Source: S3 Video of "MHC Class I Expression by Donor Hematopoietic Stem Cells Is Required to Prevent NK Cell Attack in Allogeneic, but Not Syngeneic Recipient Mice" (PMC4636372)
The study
The authors inject hematopoietic stem and progenitor cells (HSPCs), with or without MHC class I, into mice that were not irradiated. They use intravital microscopy through the intact skull bone of anaesthetised mice to ask how donor MHC class I influences recipient NK cells in the bone marrow.

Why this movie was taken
It is the wild-type donor condition, for comparison with mice given MHC class I knockout HSPCs. NK cells from poly I:C-treated BALB/c mice were labelled with the membrane dye DiI (shown green; the dye is diluted when cells divide) and injected into BALB/c mice. Allogeneic wild-type B6 HSPCs, labelled with DiD, were injected 24 h later; the caption names no colour for them here. Imaging was 1 and 2 days after HSPC injection; which day this movie shows is not stated. Single panel, 29 frames, printed clock 0 to about 14 min (about 30 s per frame). Scale bar 10 µm. A colour bar labelled Time is printed at lower right.

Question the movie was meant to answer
How, if at all, do NK cells in the marrow move over minutes in a mouse given wild-type allogeneic HSPCs?

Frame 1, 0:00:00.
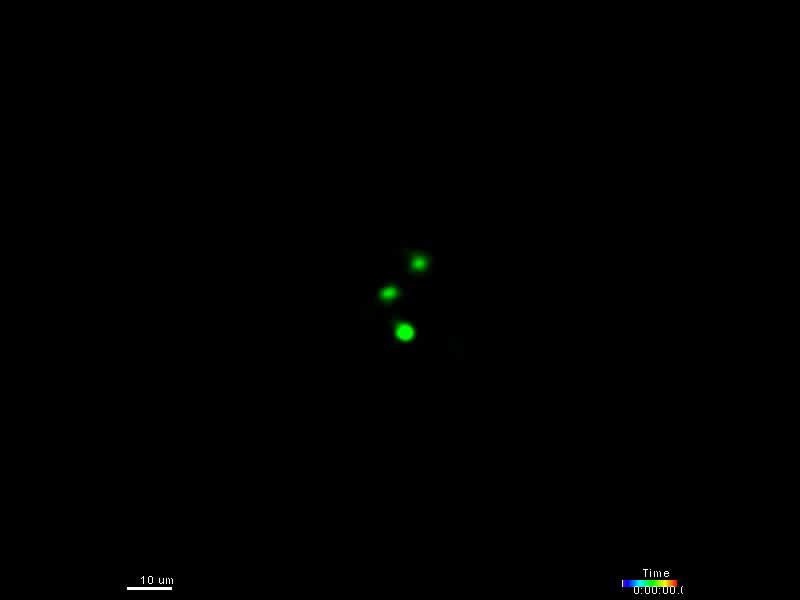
Three transferred NK cells sit close together in the skull marrow of a living BALB/c mouse, each about 9 µm from the next and the outer two about 16 µm apart, seen by the DiI held in their membranes. Marrow is a crowded tissue of blood-forming cells, stroma and thin-walled sinusoids. All of that is unlabelled here, so the darkness around the cells is not empty space. NK cells are known to weigh activating signals against inhibitory ones, the latter including Ly49 receptors that read MHC class I on the cells they touch. Poly I:C, through type I interferon, primed these cells before transfer. Wild-type B6 donor HSPCs carry MHC class I, though of a foreign haplotype (H-2b rather than H-2d), so they may restrain some NK cells and not others. The movie tests how NK cells move under that condition.

At time zero, the lowest cell is compact and round, and the middle one is slightly elongated. None shows a clear leading edge and tail, but one frame cannot tell a resting cell from a moving one. The lowest cell is brightest, which could reflect fewer divisions, heavier dye loading or a position nearer the focal plane. No separate HSPC signal is evident, so contact with donor cells cannot be judged.

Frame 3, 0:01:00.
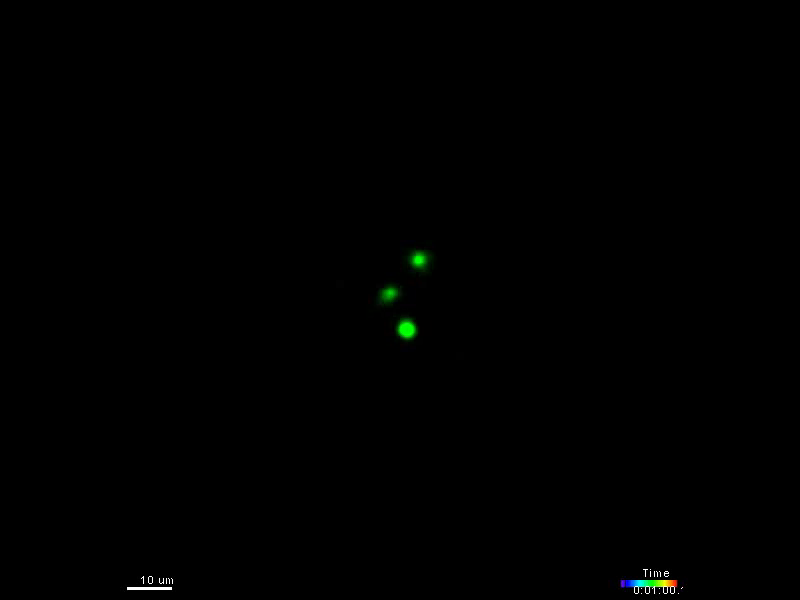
The three NK cells stay almost in place over this first minute. The top and lowest cells shift by under 1 µm, and the middle one barely moves. T cells in lymph nodes average more than 10 µm per minute (PMC4865483), but lymphocytes in marrow are known to be slower: B cells in mouse tibia were displaced by only about 0.5 µm per minute over half an hour (PMC11466647). Slow NK cells here are therefore not unusual for the tissue. They may be held by adhesion, confined by their neighbours, or between bouts of migration. The outer two shift roughly the same way, so slight tissue movement could contribute, although the middle cell does not follow.

The lowest cell remains round, with no lasting front or tail. The middle cell lengthens slightly by 30 s, then looks dimmer and more diffuse along the same axis. It may be flexing its cortex or probing locally, but tilting or moving in depth would look similar. Brightness changes this fast cannot be dye dilution by division. One minute is too short to call the cells arrested.

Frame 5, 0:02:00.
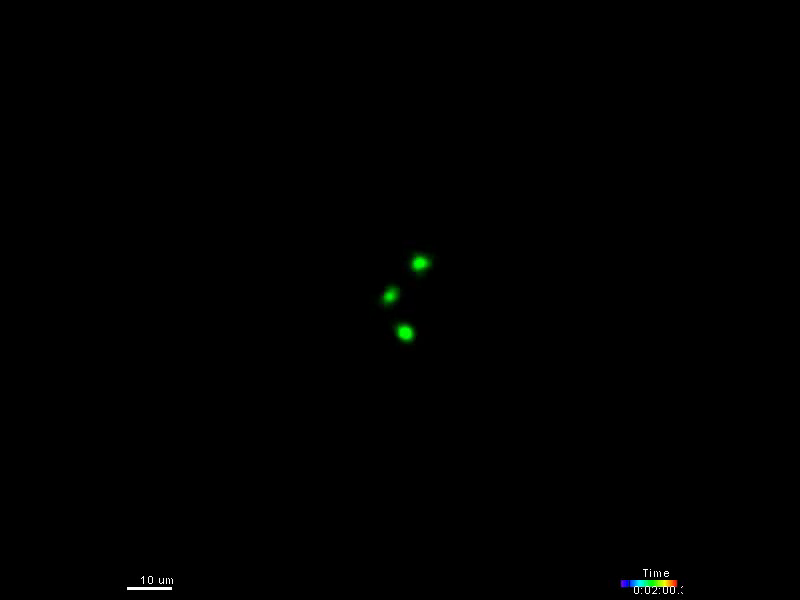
The three NK cells still hold their places into the second minute, which strengthens the case for adhesion or confinement over a brief pause. The top and lowest cells each shift by a little under 1 µm and the middle one by about half that, all with a shared component in one direction. Their spacing is nearly unchanged, so slight movement of the marrow probably explains much of this, more than crawling does.

The lowest cell, round until now, becomes slightly oval, while the middle cell stays elongated, changing its outline without advancing. Mild cortical flexing by actomyosin could do this. The top cell fades at 1:30 and then returns brighter and broader, a reversal that fits a small change in depth better than any change in its DiI. Each signal spans only about 4 µm, less than a typical NK cell, so part of each cell may be unseen. No sustained front or tail appears.

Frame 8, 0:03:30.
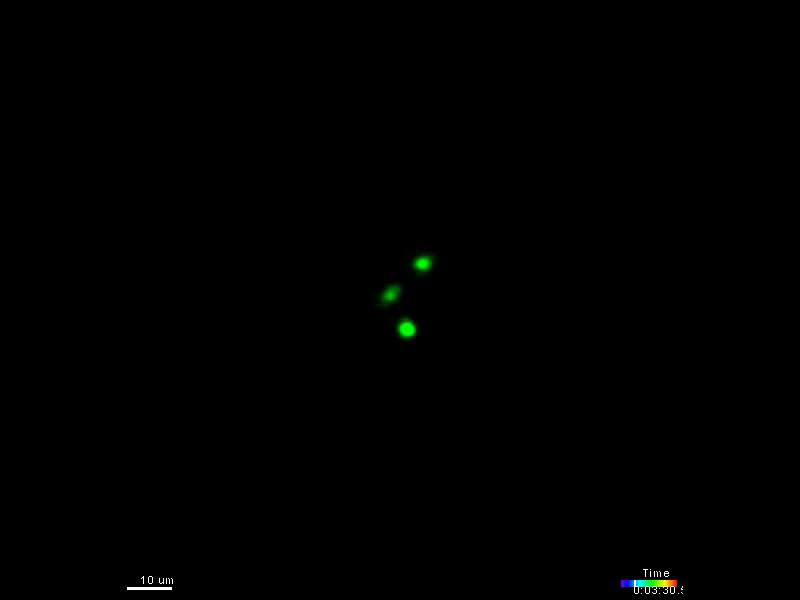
The three NK cells remain at their sites through 3:30, so slow net movement now extends well beyond a brief pause. The top and middle cells swing about 1.5 and 1.2 µm in the same direction between 2:30 and 3:00, while the lowest cell hardly moves. By 3:30 all three have shifted about 0.9 µm the opposite way, which returns the top and middle cells part of the way but carries the lowest cell past its earlier position. The shared shift fits breathing or pulse moving the marrow better than three cells crawling in step. Because the lowest cell missed the first swing, it ends about 1 µm nearer the other two than at 2:30, a hint of its own displacement but no larger than this jitter.

The lowest cell rounds up again after its brief oval phase, with only a faint bulge toward the middle cell at 2:30, so its cortex probably flexes without establishing a stable leading edge. The middle cell dims and stretches along its earlier axis, possibly extending a thin process on the side away from the top cell; one frame cannot separate that from tilt or a depth change. Neither change yields clear travel, and what holds the cells remains unknown.

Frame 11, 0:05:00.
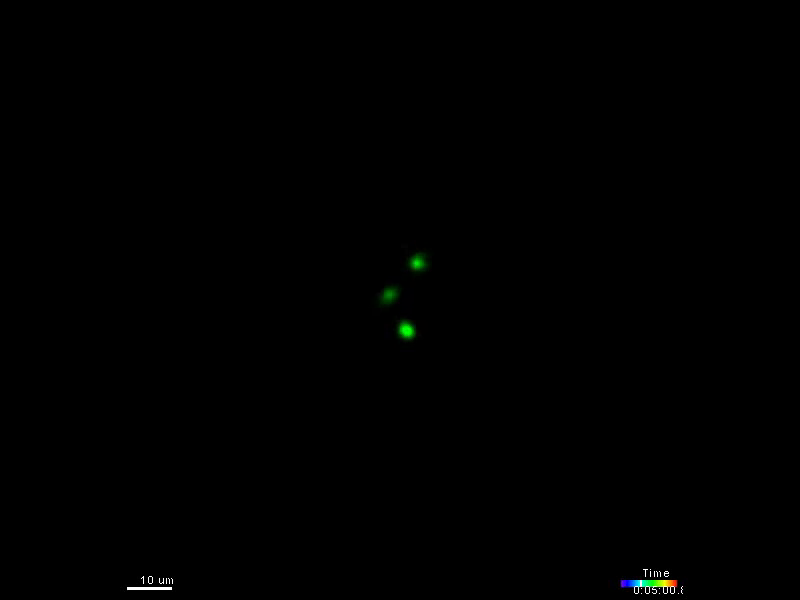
The three NK cells remain at their sites to 5:00, extending the slow net movement without showing what holds them. The top cell ends about 1 µm sideways from its 3:30 position while the lowest barely shifts, so shared tissue motion cannot explain all of it. That step is still within the earlier jitter and not yet migration. The middle cell dips by under 1 µm at 4:00 and returns by 4:30.

The middle cell appears compact and brighter at 4:00, with a faint trail still on the side away from the top cell. Its presence at both 3:30 and 4:00 modestly favours a thin process, perhaps a weak adhesion or probe, but it is not clear at 4:30 as the whole cell dims. The lowest cell becomes oval again, its long axis changing by 5:00, consistent with cortical flexing without stable polarity. All three cells are dimmer at 5:00 than at 3:30, which a small depth change or bleaching would explain better than a shared cell response.

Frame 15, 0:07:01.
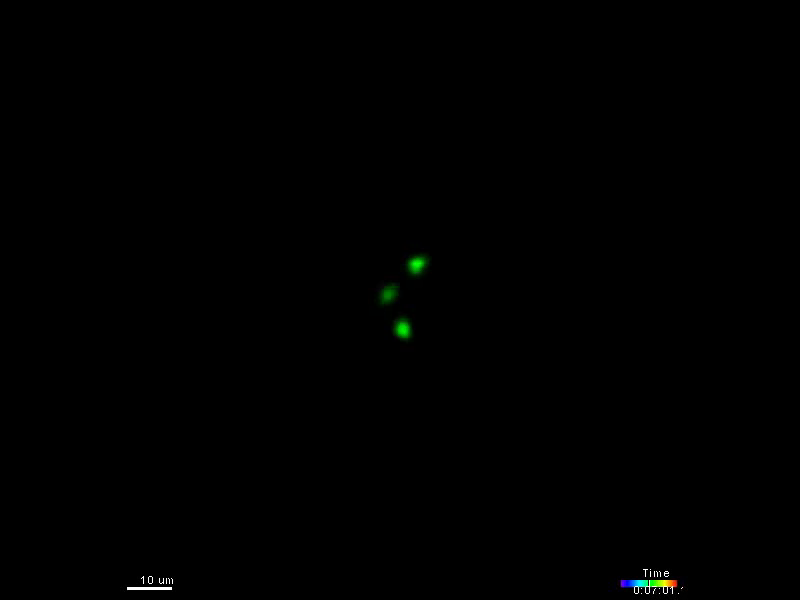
The three NK cells keep their places to 7:01, so half the movie has passed without sustained crawling. They shift together by roughly 0.5 to 1 µm by 6:00 and come back by 6:31, another reversible swing that fits marrow motion. Against that background the lowest cell drifts sideways by about 0.7 µm, slightly more than its neighbours, which is still within the jitter.

The lowest cell is round at 5:30 and 6:00, then oval again with a narrower end facing away from the middle cell. The top cell becomes wedge-shaped by 7:01. Both probably reflect cortical flexing or weak local probing, as neither cell advances behind a lasting front.

The lowest cell is bright at 5:30 to 6:00 while the other two are dim, yet by 7:01 it has dimmed and the top cell has brightened. Such opposite changes fit cells at different depths crossing the focal plane, and the top cell's recovery weakens bleaching as the explanation for the dimming at 5:00.

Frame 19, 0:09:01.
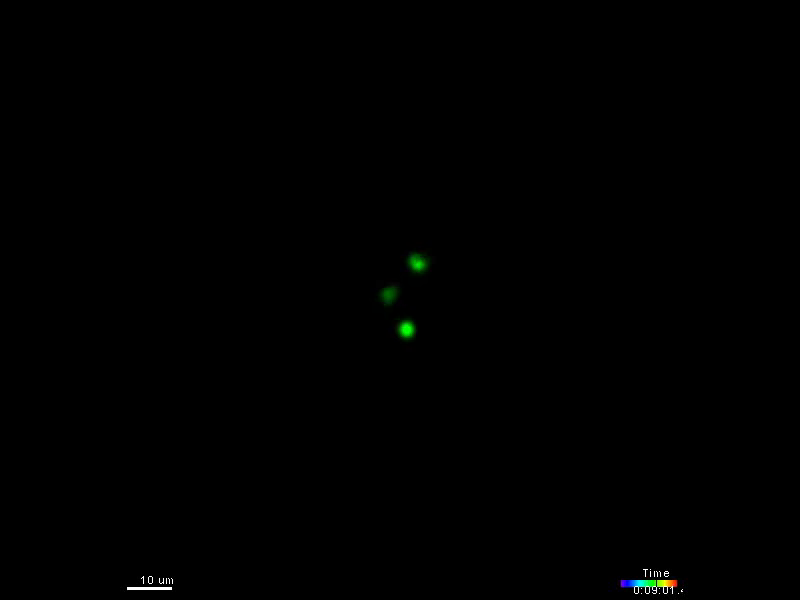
The three NK cells remain at their sites to 9:01, which makes a short pause between crawling bouts less likely and holding by adhesion or crowding more likely. The top and lowest cells swing together by about 0.5 µm at 8:01, and the middle cell follows by about 0.3 µm. The lowest cell ends about 0.8 µm sideways, mostly in the last 30 s and partly shared with the top cell. This undoes its earlier drift and puts it back where it was at 5:00, so that drift was a wobble around a site rather than the start of travel.

The lowest cell loses its narrow end by 7:31, is briefly oval at 8:01, then rounds up again. The top cell alternates between compact and wedge-shaped, as expected if actomyosin flexes the cortex without fixing a front. At 7:31 the middle cell again tapers slightly on the side away from the top cell, as around 3:30 to 4:00. This weakly supports a short process there, though by 8:01 it is gone. The lowest cell brightens while the middle stays dim, further weakening bleaching as a common cause.

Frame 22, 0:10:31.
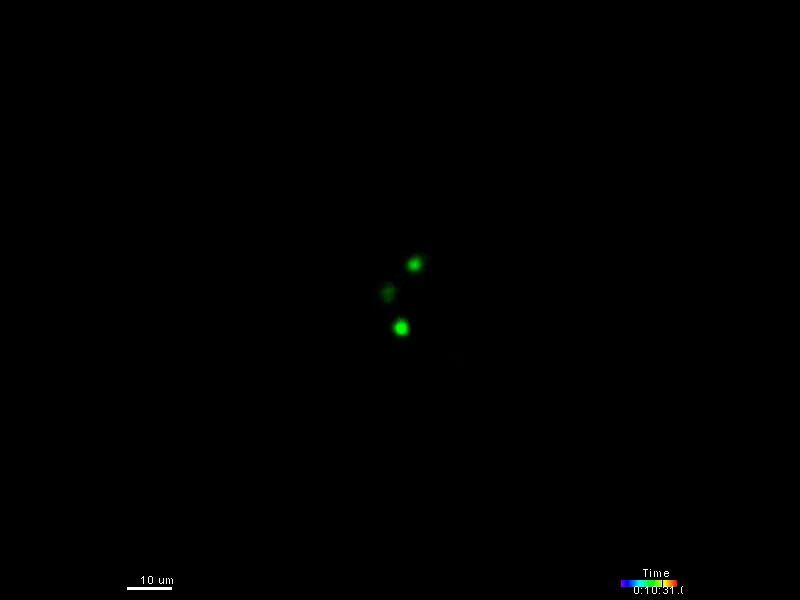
The lowest NK cell begins to leave its site in this interval, while the other two stay near theirs. Between 10:01 and 10:31 all three shift sideways the same way, the lowest by about 1.0 µm and the others by roughly 0.5 to 0.6 µm. The shared part is probably marrow motion. The lowest cell had already edged the same way by 10:01, so it is now about 1.2 µm from its 9:01 position, roughly 0.8 µm more than its neighbours. That excess could be its own displacement, but it is small and has no lasting front, so it is not yet crawling. Spacing between the cells is almost unchanged.

At 10:01 the middle cell again draws out on the side away from the top cell. By 10:31 it is dimmer and its long axis has turned by about 50°. A third appearance on the same side modestly supports a short process repeatedly extended and withdrawn, but the turning and dimming fit a cell that rotates or shifts in depth at least as well. The lowest cell goes from round to slightly oval at 10:01, then shows a faint bulge toward the middle cell, more probably cortical flexing than stable polarity.

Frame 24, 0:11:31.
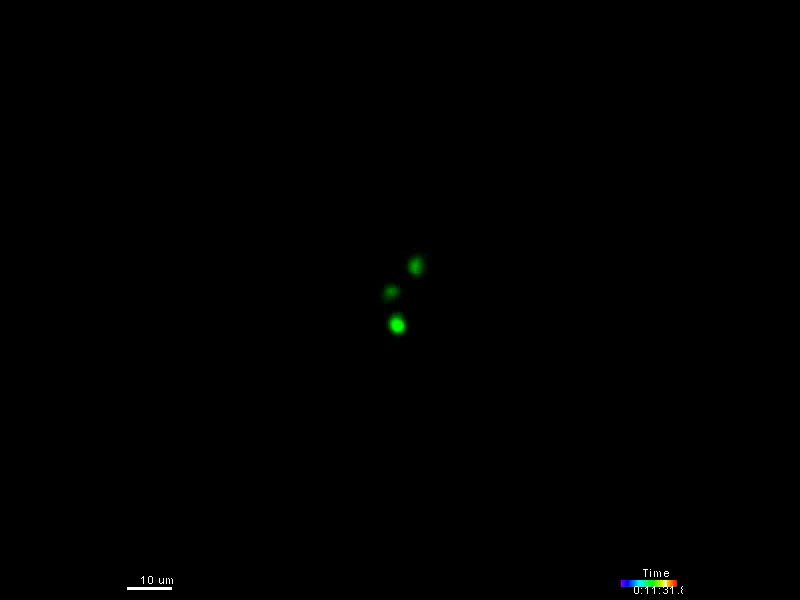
The lowest NK cell keeps travelling while its neighbours do not, the first lasting displacement in the movie. It moves about 1.1 µm over this minute in two similar steps, continuing the direction it took since 9:31. It is now about 2.3 µm from its 9:01 position, after four successive steps the same way at roughly 1.2 µm per minute. Marrow motion cannot explain this, because the middle cell moves about 0.7 µm the opposite way sideways and the top cell about 0.5 µm toward the other two. The lowest and middle cells are now about 7.5 µm apart, down from about 9 µm at 9:31. Slow crawling is likely, though being pushed by unseen marrow cells would look similar.

The lowest cell becomes oval, and by 11:31 the faint bulge facing the middle cell is clearer. This is a weak hint of polarity, though contact between the two is not shown. The middle cell tapers again on the side away from the top cell, a further recurrence that favours a short process there. It brightens as the top cell dims and changes shape, so differing depths remain an alternative explanation.

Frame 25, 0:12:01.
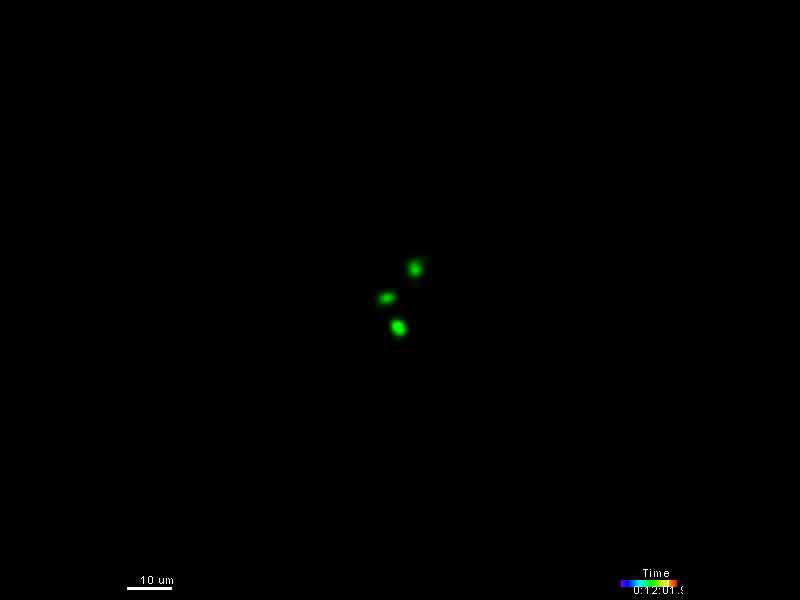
The middle NK cell now makes its largest displacement relative to its neighbours so far, while the lowest cell keeps its new position and the top cell stays near its site. All three shift the same way by about 0.6 µm, which is probably marrow motion. The middle cell travels about 1.6 µm, leaving roughly 1 µm of its own, away from the top cell and toward the side where it has repeatedly tapered. That match makes it more plausible that the taper is a real process, with the body pulled after it by actomyosin, than that it is only tilt. The cell also brightens and elongates, so rotation or a depth change could still contribute. One 30 s step, similar in size to the swing that reversed around 3:00, does not establish crawling.

The lowest cell stays oval, but its bulge toward the middle cell is no longer distinct and a faint extension appears on the opposite side. This weakens the earlier hint of polarity and again favours transient cortical flexing. The top cell also shows a faint extension, on its side facing the lowest cell, which may be a weak probe.

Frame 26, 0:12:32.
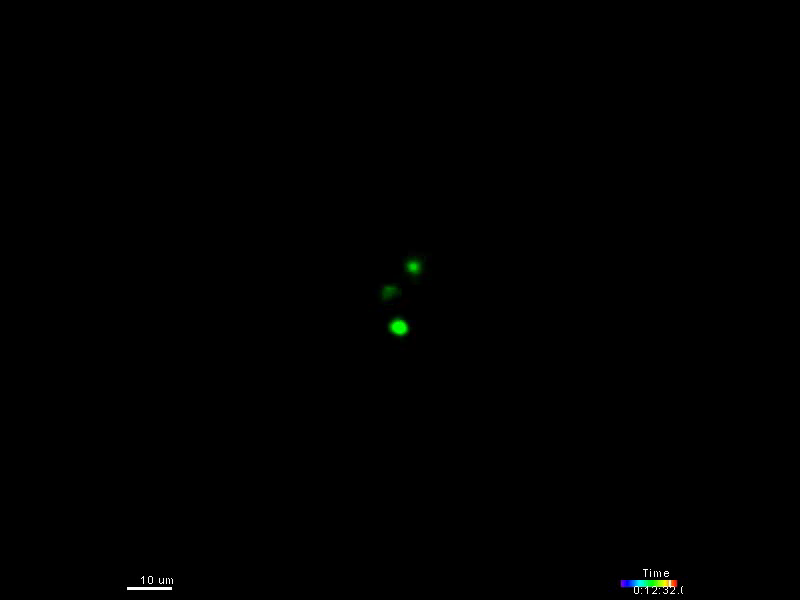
The middle NK cell gives back most of its last displacement, so that step was an excursion around its site and not the start of crawling. It returns by about 1.5 µm toward the top cell, which shifts about 0.6 µm with a component in the same direction, while the lowest cell barely moves. Marrow motion may account for part of the return, but not all of it. A cell tethered by adhesion or hemmed in by neighbours could recoil this way. However, the middle cell also dims sharply and becomes an irregular wedge, so rotation or a depth change could have moved the visible part of it. This weakens the 12:01 suggestion that actomyosin pulled the body after a process.

The lowest cell brightens and becomes less oval, with its long axis turned toward the sideways direction, and its faint extension is nearly gone, again favouring transient cortical flexing. The top cell keeps the faint extension facing the lowest cell, without yet advancing that way. Its body looks smaller and dimmer as the lowest brightens, which fits differing depths better than bleaching.

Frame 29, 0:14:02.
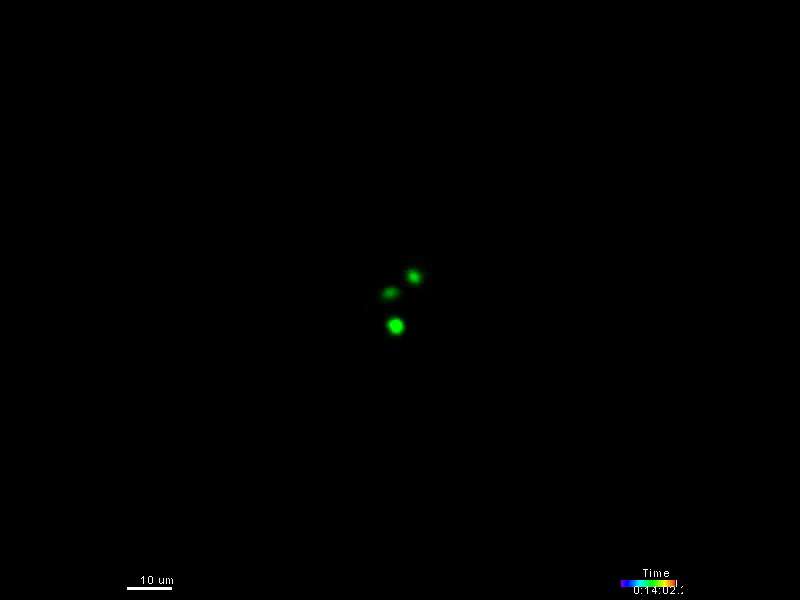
The top NK cell now makes its own lasting displacement as the recording ends, the second in the movie after the lowest cell's shift before 11:31. It moves about 2.2 µm toward its neighbours, and its steps in that direction grow from about 0.5 to 1 µm per 30 s, after a creep of roughly 1 µm the same way over the preceding minutes. The middle cell barely shifts and the lowest drifts about 0.7 µm sideways, so shared marrow motion cannot explain this. The faint extension on the top cell's leading side, present at 12:01 and 12:32, is still there at 13:02 and gone by 13:32, as the cell advances. A brief leading process followed by the body would look like this, so slow crawling is plausible, though a push by unseen neighbours or tilt remains possible. The top and middle cells end about 6.5 µm apart, and contact is not shown.

The middle cell recovers from its dim wedge to a brighter oval, again tapering away from the top cell, so that wedge probably reflected rotation or depth.

Overall, these NK cells show confined movement with two slow local shifts. Without visible HSPCs, MHC class I cannot be credited with restraining them.

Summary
NK cells read activating signals against inhibitory receptors that bind MHC class I, and actin drives their movement through crowded marrow. Here, three DiI-labelled NK cells stayed close to their sites for 14 minutes. Until about 9:01 they mostly jittered by 0.5 to 1.5 µm. The top and middle cells shared much of that jitter, as breathing or pulse would move the marrow; the lowest shared less. Their outlines flexed without a lasting front or tail.

Two cells then shifted slowly on their own. The lowest cell moved about 2.3 µm between 9:01 and 11:31 and kept that position, while its neighbours did not follow. The middle cell made an excursion at 12:01 and came back by 12:32, ending within about 0.5 µm of its start. The top cell, after a slow creep, moved about 2.2 µm toward the others between 12:32 and 14:02, preceded by a faint extension on that side. The cells therefore look restrained but not fully arrested. Adhesion and crowding remain possible causes.

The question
This movie answers it partly. NK cells in this wild-type HSPC recipient show slow, confined movement: from 0:00 to 14:02 the top cell has a net displacement of about 3.2 µm, the lowest about 2.4 µm and the middle under 0.5 µm, or at most about 0.2 µm per minute. Marrow B cells imaged in mouse tibia were displaced by about 0.5 µm per minute and plasma cells by about 0.4 (PMC11466647), so these NK cells are slow even for marrow, though the methods differ. Frames from 0:00 to 9:01 show the confinement, 9:01 to 11:31 the lowest cell's lasting shift, and 12:32 to 14:02 the top cell's.

The companion movie of a recipient of MHC class I knockout HSPCs looks different. Over 12 minutes two NK cells with low DiI travel about 12 and 19 µm, while one with high DiI moves only about 2 µm. The contrast fits more NK movement when donor cells lack MHC class I, but each movie has only three cells. In another knockout movie an NK cell beside a visible HSPC stays there for 15 minutes, so staying put does not by itself mean inhibition. HSPCs are not visible here and movement in depth is not measured, so this movie cannot show that donor MHC class I causes the restraint.

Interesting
1. The cluster tightens. The outer cells go from about 16 to 12 µm apart, the top and middle from about 9.5 to 6.5 µm, and the middle and lowest from about 9.5 to 7.5 µm, mostly after 9:31. They could be drawn to a shared unseen target or chemokine source; CXCL12, acting through CXCR4, retains NK cells in marrow (PMC3558687). Confidence in the approach is moderate; in attraction, low. Longer 3D tracking with HSPCs and stroma labelled, with and without CXCR4 blockade, would test it.

2. The middle cell repeatedly tapers on the side away from the top cell (3:30, 10:01, 11:31, 14:02). This could be a process anchored to stroma or to another cell. Confidence is low, since the extra reach is under 1 µm and its long axis and brightness also change, as tilt would cause. Faster z-stacks with an F-actin reporter, and integrin blockade, would help.

3. The lowest cell stays brightest at most times, although all three fluctuate. It may have divided less than its neighbours, but depth or uneven loading is equally possible, so confidence is low. In the knockout companion movie the bright cell stays put and the dim ones travel, so slow movement here might partly go with not having divided. Matched intensity settings and a second division dye or EdU, combined with tracking, would test that link.

